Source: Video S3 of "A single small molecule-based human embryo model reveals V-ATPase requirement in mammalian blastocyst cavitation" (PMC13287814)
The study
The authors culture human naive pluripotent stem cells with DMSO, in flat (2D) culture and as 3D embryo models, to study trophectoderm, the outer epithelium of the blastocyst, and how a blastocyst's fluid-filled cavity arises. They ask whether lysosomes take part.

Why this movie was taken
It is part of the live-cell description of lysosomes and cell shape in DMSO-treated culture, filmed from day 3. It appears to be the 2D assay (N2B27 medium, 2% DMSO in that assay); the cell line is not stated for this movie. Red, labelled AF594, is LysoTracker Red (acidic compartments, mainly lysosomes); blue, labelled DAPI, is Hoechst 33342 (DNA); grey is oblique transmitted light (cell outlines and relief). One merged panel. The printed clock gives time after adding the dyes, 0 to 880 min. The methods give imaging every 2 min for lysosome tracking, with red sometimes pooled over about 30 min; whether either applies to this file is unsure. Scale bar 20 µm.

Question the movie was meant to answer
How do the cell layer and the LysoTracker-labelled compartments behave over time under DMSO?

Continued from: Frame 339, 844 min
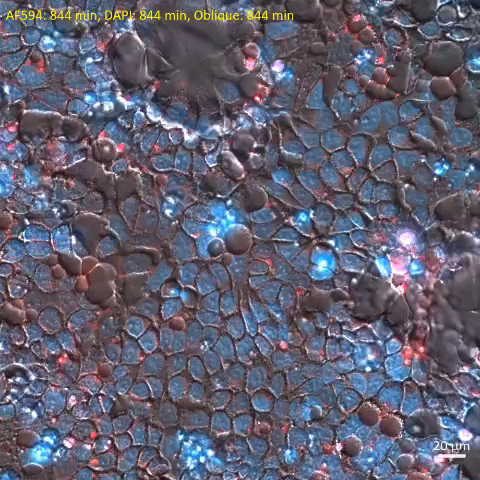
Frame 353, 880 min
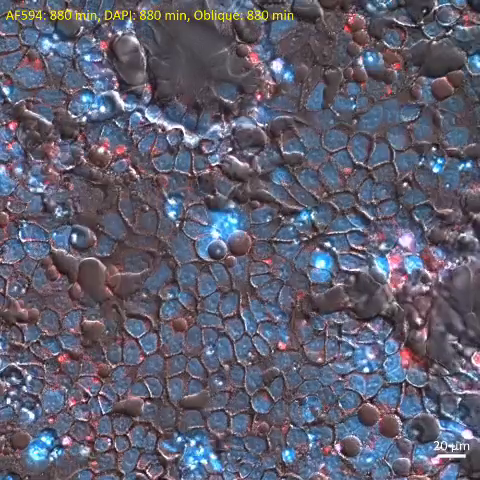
The connected fluid spaces drain around the left cluster while the self-contained vacuoles hold, and one of them acidifies. Beside the central Hoechst-bright cluster, the newer sphere gains LysoTracker until about 848 min and then keeps it through 880 min while contracting slightly. Its label now matches that of the old lower-right acidic spheres, which keep their studded rims although they too have faded. It thus completes the sequence of swelling, rounding and acidifying.

The broad unlabelled compartment above the left cluster sends a tapering tail between cells at 848-860 min, fades in relief by 868-872 min and is gone by 880 min, suggesting escape along cell borders, though focus could contribute. It leaves a roughly 17 µm rounded body containing Hoechst signal, perhaps a cell or fragment that had been pressed against it. The forked space above collapses too, while wedge-shaped spaces open among lower-left cells, consistent with redistribution. The multicellular cavity remains non-acidic.

The recording therefore ends with two behaviours: reversible fluid movement through probable intercellular spaces, and slower acidification of discrete vacuoles. Lysosomal delivery is plausible, but fusion and discharge into the cavity remain unproven.

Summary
Human naive pluripotent cells in DMSO form an epithelium-like sheet that stays mostly packed and polygonal for 880 min, but continually rearranges its fluid. Two kinds of compartment emerge. Unlabelled spaces, probably between cells, swell, join and collapse within minutes. Discrete vacuoles often swell, round up and then gain LysoTracker, typically over 10-30 min and over about 80 min in the largest, as proton pumping or lysosome delivery would produce.

The irregular space present at 0 min, on the right, is mostly collapsed by 192 min. A second, upper space opens at 212-220 min where cells had been packed, and grows into a non-acidic multicellular cavity: about 1,000 µm² in profile at 256 min, 3,200 at 324 and 5,300 at 600 min. It persists through 880 min with folds across its floor.

Cells divide and die throughout, and acidic debris accumulates, notably on the right. LysoTracker fades across the sheet by 880 min, even in spheres whose size no longer changes, so bleaching or dye loss probably contributes; real loss of acidity cannot be excluded.

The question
The movie answers this partly. It shows clearly that the sheet stays joined while fluid spaces form and collapse, and that a cavity about 90 µm wide opens locally (absent at 192 min, present at 356 min, about 115 µm at 600 min). A small sphere drifts through it after 688 min, which favours an open lumen. It also shows individual vacuoles acidifying, such as the large lower-right compartment, unlabelled at 0 min and labelled by about 150 min. Puncta stud some vacuole rims, but neither lysosome fusion nor discharge into the cavity is resolved. The cavity's lack of label does not exclude discharge, because released acid would be diluted; in mouse embryos, cytoplasmic vesicles are released between cells as the first lumen forms (PMC6912163). Without a DMSO-free control, lineage marker or depth information, the movie cannot assign these behaviours to DMSO or trophectoderm.

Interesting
1. Acidified vacuoles slowly shrink. What appears to be one lower-right compartment falls from about 36 µm wide at 0 min to 29 at 192, 22 at 356 and 16-18 at 540, then holds to 880 min. It may be exporting ions and water, as maturing macropinosomes do in macrophages, where luminal acidity opens a chloride channel needed for shrinkage (PMC9203271). The shrinkage is fairly certain, the mechanism is not. Test with a fluid-phase dextran pulse, z-stacks, and V-ATPase, PIKfyve or chloride-channel inhibitors.

2. Neighbours may clear dying cells. A Hoechst- and LysoTracker-positive body seen at 540 min becomes smaller and more evenly acidic beside a separate nucleus by 600 min, suggesting engulfment and digestion. Confidence is moderate. Test with mosaic membrane labels, LC3 or LAMP1 reporters and a caspase inhibitor.

3. Several cells hold metaphase plates for over 40 min. At least three of these then separate their chromatin (upper right at 260-264, left at 384-388, lower right at about 484 min), so this is delay rather than arrest; others lose the plate without resolved sisters. Light, Hoechst, DMSO or crowding could delay anaphase; strong blue light alone prolongs mitosis in cultured human cells (PMC10620154). The delay is fairly certain, its cause unknown. Test with low-light H2B imaging, with and without DMSO.

